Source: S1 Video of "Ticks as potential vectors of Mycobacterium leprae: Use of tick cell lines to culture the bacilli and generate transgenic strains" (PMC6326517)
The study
The authors ask whether ticks could carry the leprosy bacillus, and test tick cell lines as hosts for it in culture. They also electroporated a patient-derived M. leprae strain (PA4) with the plasmid pCHERRY3, which encodes the far-red fluorescent protein mCherry and hygromycin resistance, and placed the bacteria in IDE8 cells, a line from embryos of the tick Ixodes scapularis.

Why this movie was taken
To follow an intracellular M. leprae-mCherry bacterium live in the presence of an antibiotic. Infected IDE8 cells, 2 weeks after transformation, were kept at 30°C in a glass-bottomed dish with 150 µg/mL ofloxacin; filming began 5 h after the drug was added. Single panel, greyscale widefield fluorescence (590 nm LED); the signal of interest is mCherry made by the bacterium. One frame every 5 min for about 3 h; the printed clock (h:min:s) counts from the start of filming. Scale bar 10 µm. No untreated control is shown.

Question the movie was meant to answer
Does the mCherry signal of the bacterium inside the tick cell change during ofloxacin exposure, and if so when and how?

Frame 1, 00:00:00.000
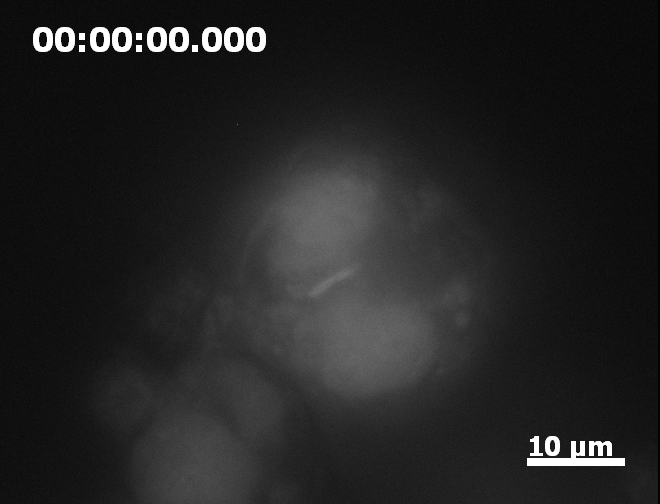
A single *M. leprae* bacillus sits in an IDE8 tick cell and is still holding the mCherry it makes from pCHERRY3, five hours into ofloxacin exposure. It appears as a slender, slightly bent rod about 6 µm long, with signal along most of its length, so the protein seems to be retained within a cell body that is still rod-shaped. The rod lies between two large rounded bodies of the host, each over 10 µm across. These may be nuclei or big vacuoles or inclusions; their diffuse glow is probably autofluorescence plus out-of-focus light, and it leaves the bacterium only modestly brighter than its host. One widefield plane cannot show whether a phagosomal membrane surrounds it.

*M. leprae* is an obligate intracellular pathogen that takes many days to double, so division is not expected in three hours. Ofloxacin must cross the host membranes and the waxy mycobacterial envelope to reach DNA gyrase, where it stalls DNA replication and can cause lethal breaks. Because mCherry is generally stable and acid-tolerant, blocked synthesis alone should dim it slowly; rapid loss would suggest leakage or proteolysis, though bleaching and focal drift could mimic it. Signal now shows retained protein, not proven viability.

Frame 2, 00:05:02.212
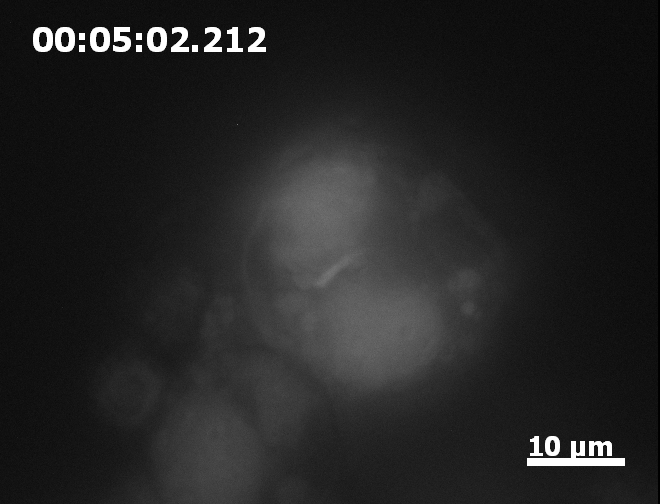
The bacillus keeps its mCherry over these five minutes, with no sign of leakage or breakdown: the rod's main part still stands out from the host about as clearly as before. It is carried roughly 1–1.5 µm along with the two large bodies and the small granules near the host's far edge. That shared shift points to movement of the whole IDE8 cell, or stage drift, rather than travel by the bacterium, since *M. leprae* has no flagella.

The rod also tilts about 10° more steeply and looks more bent, with one end fading into a faint tail. Probably host cytoplasm or the neighbouring bodies are turning it, tipping that end out of focus; five minutes is too short to read this as growth, or as shortening caused by ofloxacin. The host's rounded margin now shows more clearly, which places the rod within the cell's outline, though one plane cannot prove it is inside.

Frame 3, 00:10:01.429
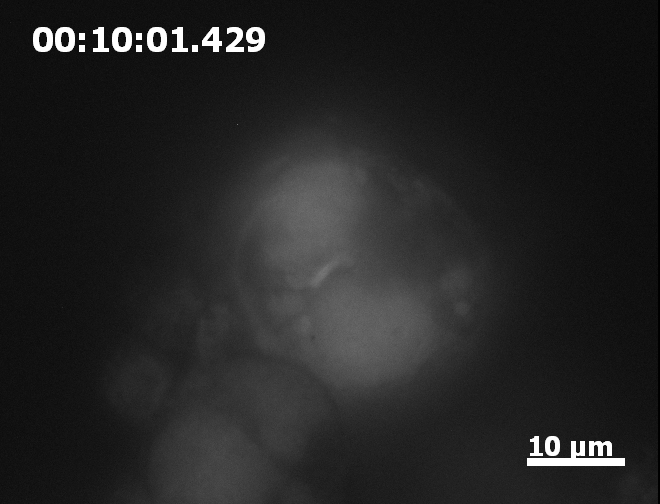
The bacillus still holds its mCherry about 5 h 10 min into ofloxacin: its brighter segment, now nearer 3 µm, stands out from the host at least as well as before. Its faint far half bends away from that segment, which has turned only a few degrees steeper. Tilting out of the focal plane probably explains the shorter bright stretch; localized protein loss is possible, but one small change cannot show it.

The IDE8 cell is the mover here, and it moves as one piece. Its two large bodies, the far-edge granules and the rod all shift by about 0.7–0.8 µm in the same direction, so the bacterium simply rides with its host and host contents are not visibly sliding past it. A small neighbouring cell moves by a similar distance the opposite way and a larger neighbour hardly follows, so stage drift, left open earlier, cannot be the whole explanation. Loosely attached cells are probably settling against each other. A small vesicle beside the lower body has sharpened, which fits a slight change in the depth seen.

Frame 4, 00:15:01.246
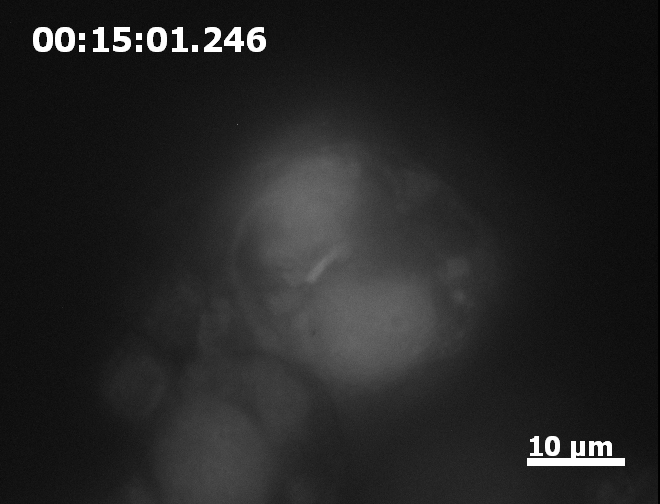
The bacillus keeps its mCherry about 5 h 15 min into ofloxacin. Its bright segment is at least as bright as before and now reads straighter and slightly longer, about 4 µm, with only a short faint tail at the end nearer the host's centre. This partial recovery favours the earlier explanation that the rod tilts in and out of focus, and weakens the idea of local protein loss. Growth on this scale is implausible for *M. leprae* in five minutes.

The IDE8 cell now turns slightly as well as shifting. The far-edge granules move about 1.1 µm, and the rod and large bodies about 0.7–0.8 µm; the upper body slips sideways relative to the lower one while the granule side swings up. That pattern fits a small rotation of the cell of about two degrees, and the rod steepens by a few degrees in the same sense, so the host probably carries and turns the bacterium passively. The vesicle beside the lower body has blurred again, so its earlier sharpening was probably a focus change. No antibiotic effect on the reporter is evident yet.

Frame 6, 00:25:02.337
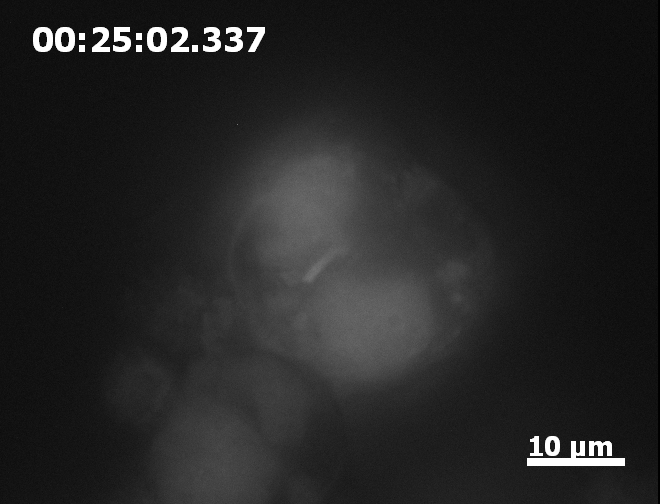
The bacillus is still retaining mCherry about 5 h 25 min into ofloxacin, and more of its length is readable again: the bright segment is now roughly 4.5 µm, and with its faint, bent end the rod spans about 5.5 µm, close to its starting length. Its contrast with the host has not clearly changed. Signal returning to the end that had faded argues against irreversible local leakage or proteolysis there, and supports the earlier view that this end tips in and out of focus. Blocking gyrase would not by itself remove mCherry already made, so steady signal fits either a living or a growth-arrested bacterium.

The IDE8 cell is calmer than in the first ten minutes. The large bodies, granules and rod shift by about half a micrometre or less, and the rod stays lodged between the bodies. The host's margin and a neighbouring cell's rim both look crisper, so a slight focus change probably explains most of the difference. The host shows no blebbing or collapse.

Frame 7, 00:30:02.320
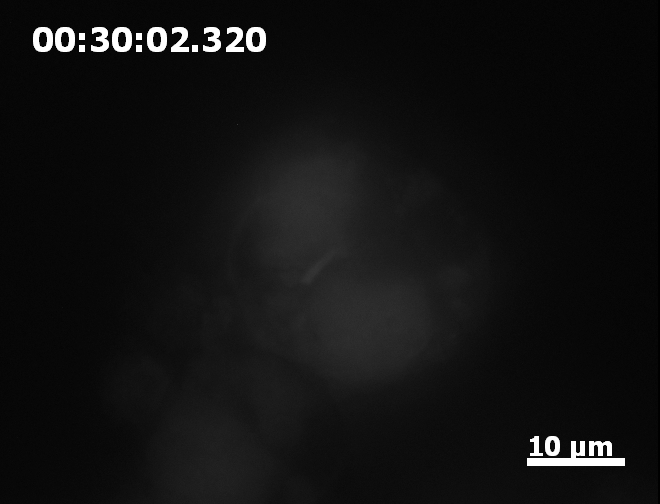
The bacillus probably has not lost mCherry selectively here, even though its signal falls by about half within five minutes. The host's two large bodies, the far-edge granules, the neighbouring cells and even the cell-free background dim by a similar proportion. Neither ofloxacin acting on bacterial gyrase nor leakage from one bacterium could darken all of these together. A change in lamp output, exposure or display scaling is the likeliest cause, so raw brightness cannot be compared across this step.

Relative to its host, the rod remains modestly brighter. It keeps its slight bend, its place between the two bodies and a readable length of about 5 µm, with the faint end still just traceable. Retained protein in an intact rod therefore remains the best reading, although a small real loss could be hidden by the dimming. The IDE8 cell has barely moved and shows no blebbing or collapse.

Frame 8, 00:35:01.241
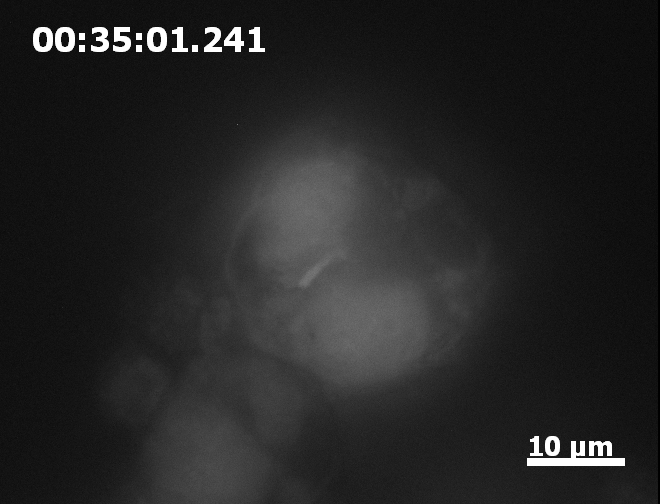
The bacillus still holds its mCherry about 5 h 35 min into ofloxacin, and the last dimming was not protein loss. Its signal has come back within five minutes together with that of the host's large bodies, the granules, the neighbouring cells and the cell-free background. A bacterium whose gyrase is blocked could not refill itself so fast, still less brighten its surroundings, so this supports the illumination, exposure or scaling explanation.

The rod stands above its host by the same proportion as before the dip. It spans about 5.5 µm, with a brighter segment of roughly 3.5 µm and a fainter end that bends along the edge of the upper body. That uneven signal probably still reflects tilt through the focal plane. The rod moves about 0.3–0.4 µm, and both large bodies move with it by the same amount, so the bacterium stays lodged in its place and rides with the host. The IDE8 cell keeps its rounded margin without blebbing; small dark spots in its lower body, perhaps vacuoles, are probably just easier to see now.

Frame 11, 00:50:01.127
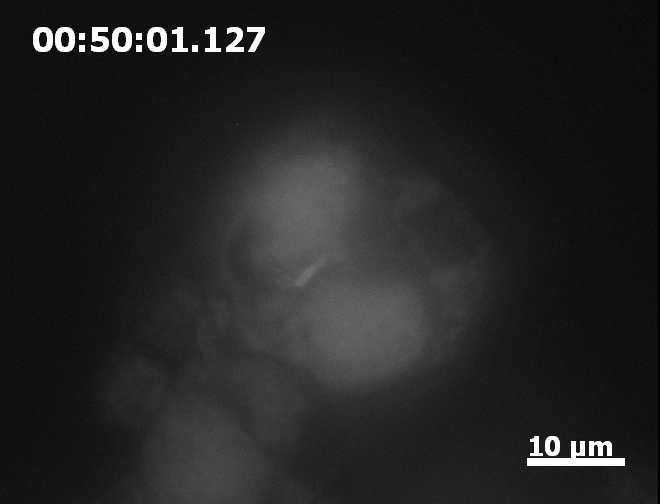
The bacillus goes on retaining its mCherry about 5 h 50 min into ofloxacin, with no abrupt leak or breakdown over these fifteen minutes. Its bright segment is still about 4 µm long within a readable length of about 5 µm. The rod may look slightly softer, but its contrast with the host changes by no more than a few per cent, and the host's margin and the dark spots in its lower body have blurred too. A small focus change therefore explains this better than selective protein loss.

The rod has shifted about half a micrometre toward the nearer host margin at an essentially unchanged angle, still lodged between the two large bodies. The lower body shifts by nearly as much in the same direction and the upper body by somewhat less, so cytoplasmic settling probably carries the bacterium passively. The IDE8 cell shows no blebbing or collapse. If ofloxacin has already stalled gyrase, the stable reporter does not yet reveal it.

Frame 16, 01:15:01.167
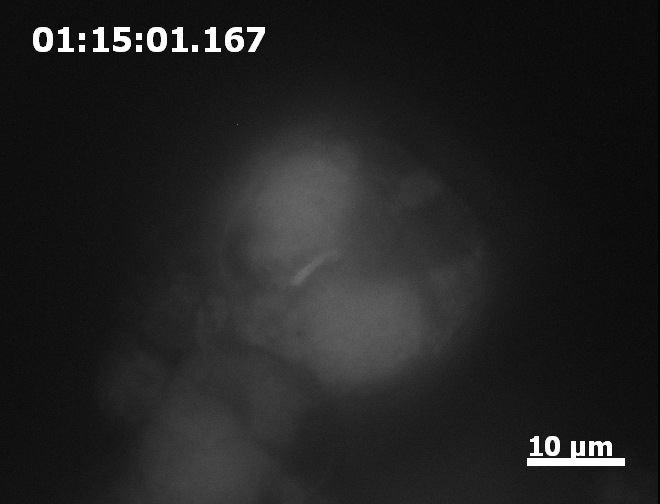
The bacillus still holds its mCherry about 6 h 15 min into ofloxacin, and no sudden loss occurs in these 25 minutes. The rod can be followed as a shallow, continuous arc of nearly 6 µm, about its starting length, because its once-faint end reads more evenly with the rest. That again favours tilt through the focal plane over local protein breakdown. Its brighter end has softened slightly, but the host's large bodies have dimmed a little too, so mild bleaching or defocus could account for it; a small real loss of mCherry remains possible. An intact outline and retained reporter do not show whether gyrase is already blocked.

The IDE8 cell stays rounded, without blebbing or collapse, and the rod remains lodged between its two large bodies, moving by only about half a micrometre. The far margin looks crisper while the margin beside the upper body blurs, so slight settling or focal change is likelier than active remodelling.

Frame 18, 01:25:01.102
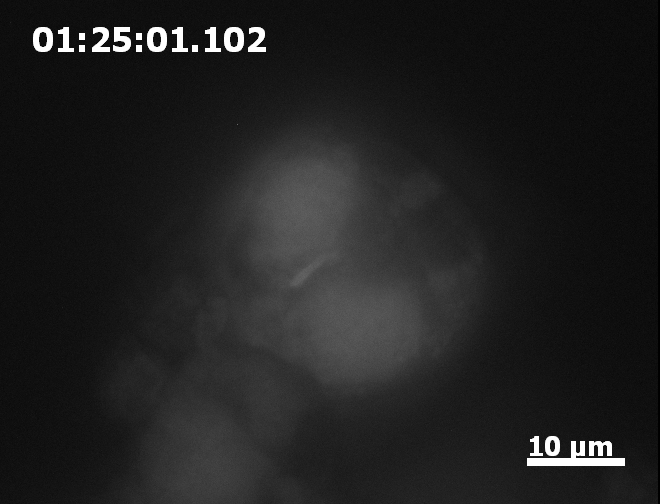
The bacillus is still holding its mCherry about 6 h 25 min into ofloxacin, and most of its apparent dimming is not its own. The host's large bodies, the granules and the neighbouring cells all lose about 7–8% over these ten minutes. Neither leakage from one bacterium nor ofloxacin acting on its gyrase could darken separate cells, so a slight change in lamp or exposure is likelier.

Beyond that shared step, the rod's contrast falls only by a further few per cent, and it becomes slightly broader while the total light across it hardly changes. A little defocus spreads light in this way, whereas leakage or proteolysis would remove it; the vesicles beside the lower body also lose some definition. A real loss of mCherry is therefore not needed to explain the view, though a small one could be hidden. The brighter segment remains about 4 µm long, and the end bending along the upper body is fainter.

The rod barely moves between the two bodies, and the IDE8 cell stays rounded without blebbing.

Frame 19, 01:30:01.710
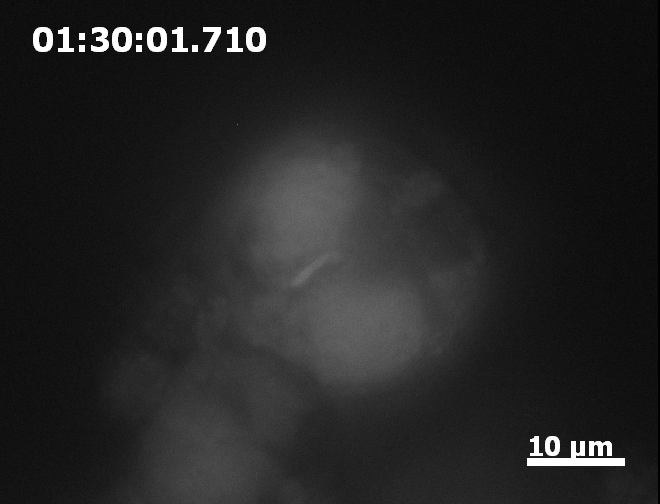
The bacillus still holds its mCherry about 6 h 30 min into ofloxacin, and the dimming of the last notes has reversed. The rod brightens by about 12% in five minutes, but the host's large bodies, the granules and the neighbouring cells brighten by almost the same amount. A bacterium cannot light up its surroundings, so this is a shared change of lamp or exposure, not new mCherry synthesis, and it confirms that the preceding fall was mostly not protein loss. The rod's contrast relative to its host and its width stay the same, so a return to better focus is not needed to explain the recovery.

The brighter segment is a little over 4 µm, and the bent end beside the upper body can be traced again, giving about 5.5 µm in all. The rod keeps its position and angle between the two bodies, and the IDE8 cell stays rounded without blebbing. Ofloxacin may already have stalled gyrase, but the envelope apparently still retains the reporter, which says nothing certain about viability.

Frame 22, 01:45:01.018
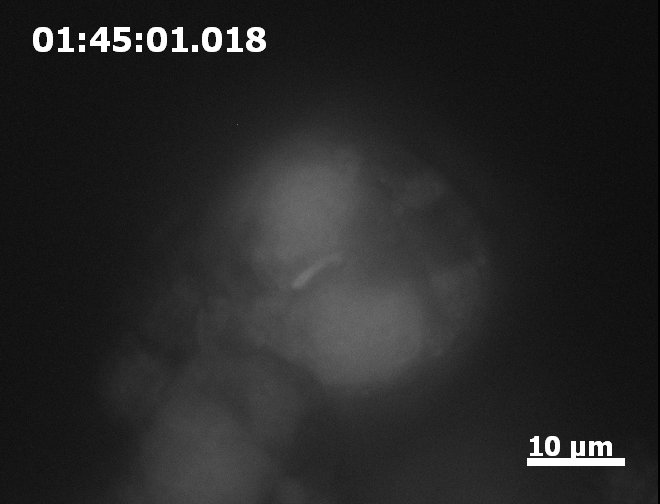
The bacillus still retains its mCherry about 6 h 45 min into ofloxacin, with no progressive fading over these fifteen minutes. It remains a continuous, gently bent rod of about 6 µm, and its thinner end beside the upper body is at least as traceable as before. This further weakens the case for the leakage or proteolysis raised earlier, although stable mCherry could persist after gyrase is blocked and a small loss could still be masked by host glow.

The IDE8 cell changes more than the bacterium. The upper body's outer flank looks narrower, mainly in the later part of the interval, while the rod moves less than half a micrometre. Slight rotation or settling of the host contents is possible, but a changed focal plane could also redraw that flank, so this is not evidence of shrinkage. The cell's far margin stays rounded, without blebbing or collapse.

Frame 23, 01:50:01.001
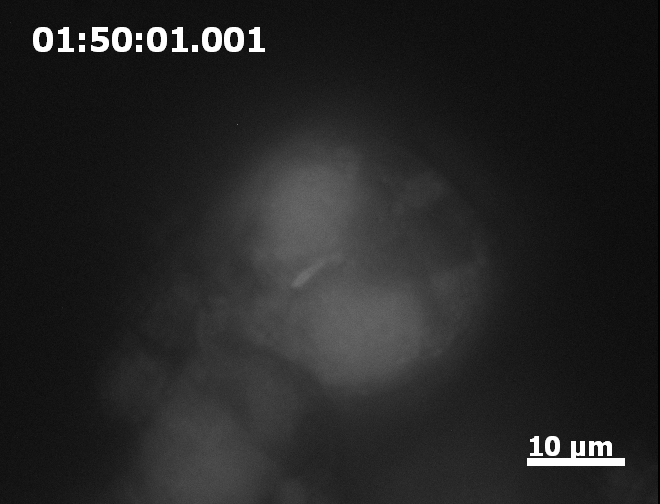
The bacillus still holds its mCherry about 6 h 50 min into ofloxacin, with no measurable loss in these five minutes. It is a few per cent dimmer, but so are the host's large bodies, the neighbouring cells and the cell-free background, so its contrast with the host is the same as five minutes ago. A shared lamp or exposure change explains this without leakage or proteolysis. The brighter segment is still about 4 µm long, and the bent end can be traced along the upper body in the same place and at the same angle.

The steady signal fits either a living or a growth-arrested bacterium. In *M. tuberculosis*, mCherry made from this family of plasmids persisted for days when protein synthesis was blocked, but fell when a bactericidal drug was used (PMC2843721). So far the bacillus shows the first pattern, though a different species and drug could behave differently.

The IDE8 cell keeps its rounded far margin and shows no blebbing.

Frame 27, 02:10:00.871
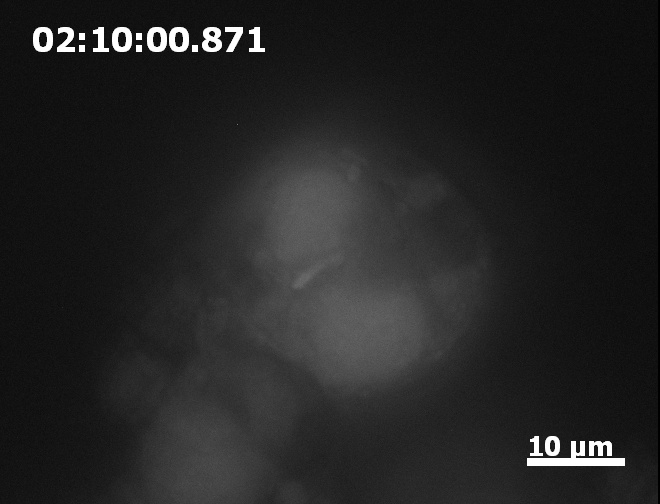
The bacillus keeps its mCherry almost unchanged for most of these twenty minutes, then shows a first small dip of about 7% in the last five, about 7 h 10 min into ofloxacin. The dip is not shared by the lower body or the neighbouring cells once their common brightness change is allowed for. It is still small enough to be noise or a slight change of tilt, so leakage or proteolysis is possible but unproven. The rod does not broaden, stays in the same place and lies at almost the same angle.

The host view has meanwhile changed more than the bacterium. Granules at the upper body's shoulder sharpen, the upper body narrows further, from about 9 to 8 µm, and a small rounded body begins to separate from the rod's thin far end. That body may be a host granule touching the rod, in which case part of the 'bent end' was never bacterium. The focal plane has probably moved within the host, or the host has turned slightly; either would redraw the upper body without shrinkage. The IDE8 cell stays rounded without blebbing, so host lysis is not driving the dip.

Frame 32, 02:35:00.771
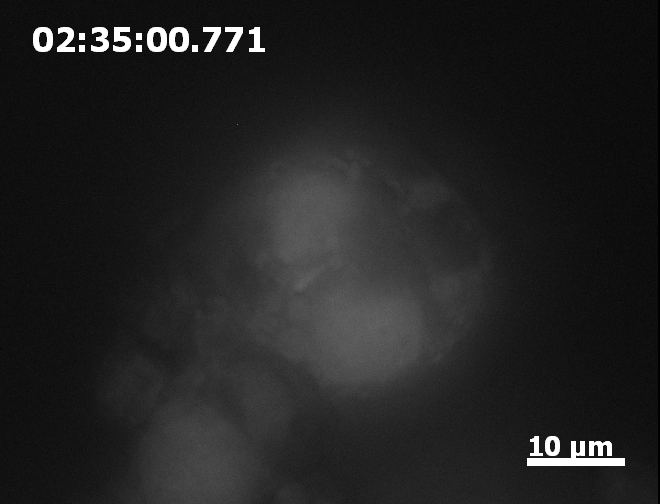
The bacillus now clearly loses mCherry signal, about 7 h 35 min into ofloxacin. Its contrast falls by about 40% over these 25 minutes, gradually at first and faster in the last ten, while the lower body changes by about 1% and the upper body by about 6%. A lamp change cannot do this, and bleaching fits poorly because earlier exposures had left the rod almost unaffected. The rod stays in place at the same angle, without fragmenting, so there is no visible burst.

Defocus should spread the rod's light into a wider, fainter band, but the rod stays about 0.9 µm wide and the total light across it falls by over 40%. Granules and other cells do sharpen slightly, so some change of depth or tilt remains possible, yet it is no longer the better explanation. Slow leakage through a damaged envelope, or proteolysis, fits. With this plasmid family in *M. tuberculosis*, mCherry persisted when synthesis was blocked but was lost after killing by kanamycin (PMC2843721), so dying is a reasonable guess, not a demonstration.

The rod's own signal is traceable for about 4 µm; the rounded body at its far tip now looks like a separate host granule. The IDE8 cell stays rounded without blebbing.

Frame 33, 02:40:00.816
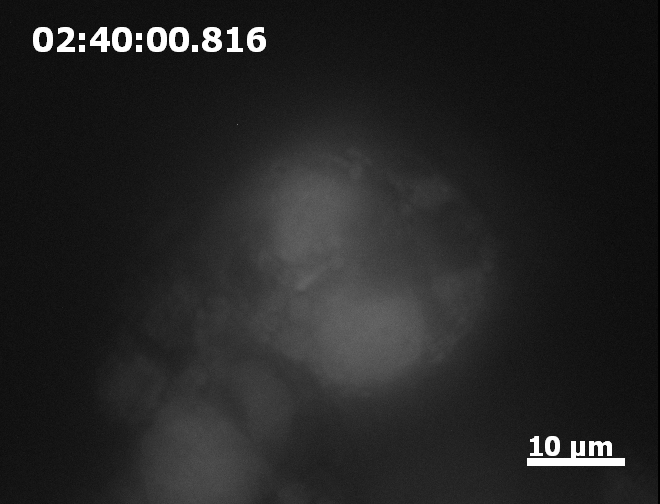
The bacillus stays at its weakened mCherry level about 7 h 40 min into ofloxacin, neither recovering nor falling further in these five minutes. The rod brightens slightly in raw terms, but the host, the neighbouring cells and the cell-free background brighten by about 5% with it, so its contrast with the host is unchanged. Neither new synthesis nor further loss needs to be invoked; the lamp or exposure has shifted a little.

The rod keeps its width, its place and nearly its angle, and about 4 µm can still be followed from its brighter pole toward the rounded granule at its other tip. The granules around the upper body are as sharp as before. A pause in a decline of this kind is compatible with stepwise leakage or proteolysis, but five minutes is too short to show that the process has stopped. The IDE8 cell stays rounded without blebbing, so host lysis is still not the evident cause.

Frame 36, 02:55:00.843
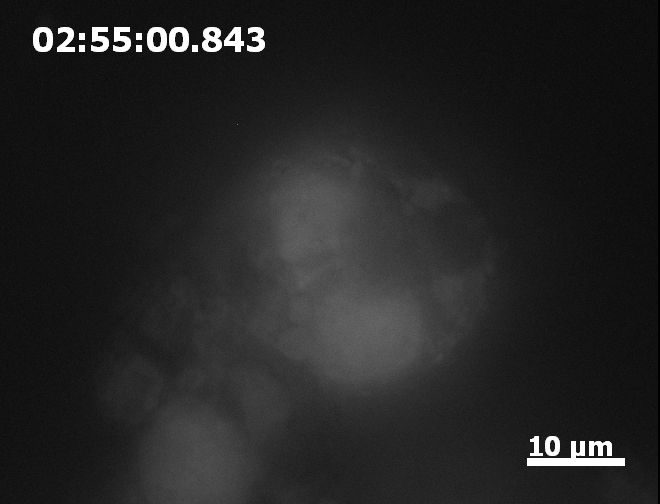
The bacillus has lost roughly another half of its remaining mCherry contrast, about 7 h 55 min into ofloxacin. It fades in every view across these fifteen minutes, with no single burst-like step, and now stands only about 9% above its host. A faint, narrow line of about 4 µm can still be followed, brightest at one pole, so the rod is nearly lost but not gone. The host's two large bodies change by about 2% or less, so a lamp change does not explain the loss.

The fading line does not widen; if anything it narrows. Defocus should broaden it, so loss of fluorescent protein from the rod fits better, by slow leakage through a failing envelope or by proteolysis. Vesicles beside the lower body and a small neighbouring cell's rim sharpen slightly, however, so some change of depth or tilt may add to it. Selective bleaching is possible but fits poorly, since the rod fades faster now than under earlier exposures. Fading does not prove that the bacterium died, and the IDE8 cell stays rounded without blebbing.

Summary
A single *M. leprae* bacillus inside, or at least within the outline of, an IDE8 cell carries mCherry made from pCHERRY3, lodged between two large host bodies. Ofloxacin blocks gyrase, but stable mCherry already made should persist unless it leaks, is degraded or bleaches. During the first fifteen minutes the host shifts and turns slightly, largely carrying the bacterium with it; it then becomes quieter. From 00:00 to about 02:05 the bacillus keeps its signal as a bent rod of roughly 5–6 µm. The dimming at 00:30 and the smaller one at 01:25 are shared with the host and neighbouring cells and reverse within five minutes, so they come from lamp or exposure. From about 02:10 the rod fades: it keeps about 85% of its earlier contrast at 02:15, a little over half at 02:35 and about 30% at 02:55, about 7 h 55 min into ofloxacin. The lower body hardly changes, the upper body dims modestly and narrows, and the IDE8 cell remains rounded without blebbing. Slow leakage or proteolysis fits best, though a change in depth or tilt may contribute.

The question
Yes, the signal falls, and late. It is steady relative to the host for about two hours of filming, then drops by roughly 70% over the last 45–50 minutes, gradually, with a pause at 02:35–02:40 and no burst-like step. Nearly constant host brightness rules out a lamp change. The rod does not broaden as it fades, which argues against simple defocus. Bleaching should act from the first exposure, so two steady hours followed by a fast fall fit it poorly. In *M. tuberculosis*, mCherry from this plasmid family persisted under a bacteriostatic drug and fell under a bactericidal one (PMC2843721), so the fading is what a dying bacillus could look like. With one bacterium, one plane and no untreated control, the movie cannot attribute it to ofloxacin or show that the bacterium died.

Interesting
1. The rod stays narrow and in place while its light disappears, with the last brightness at one pole. This could mean slow envelope leakage or proteolysis inside an intact rod wall. Confidence is moderate that signal is really lost, low about how. Z-stacks with a membrane-integrity dye and a second, envelope-bound label, in treated and untreated bacteria, would test it.

2. The host's upper body narrows from about 10 to 7.5 µm between 01:30 and 02:55, and granules become visible around its top and at the rod's far tip, beginning before or around the onset of fading. The host could be moving lysosomes or autophagic vesicles toward the bacterium. Confidence is low, because a changed focal plane or a slight turn of the cell could produce both. Nuclear and lysosomal dyes, imaged in three dimensions, would identify the body and granules.

3. The bacillus is already about 6 µm long at the start, and the movie shows no growth. Quinolones make *E. coli* filament, but in *M. smegmatis* nalidixic acid, an older quinolone, arrested growth without filamentation (PMC6761567), so a drug-induced length is speculative. Lengths before and after ofloxacin in many bacteria, with *recA* transcript levels, would test it.

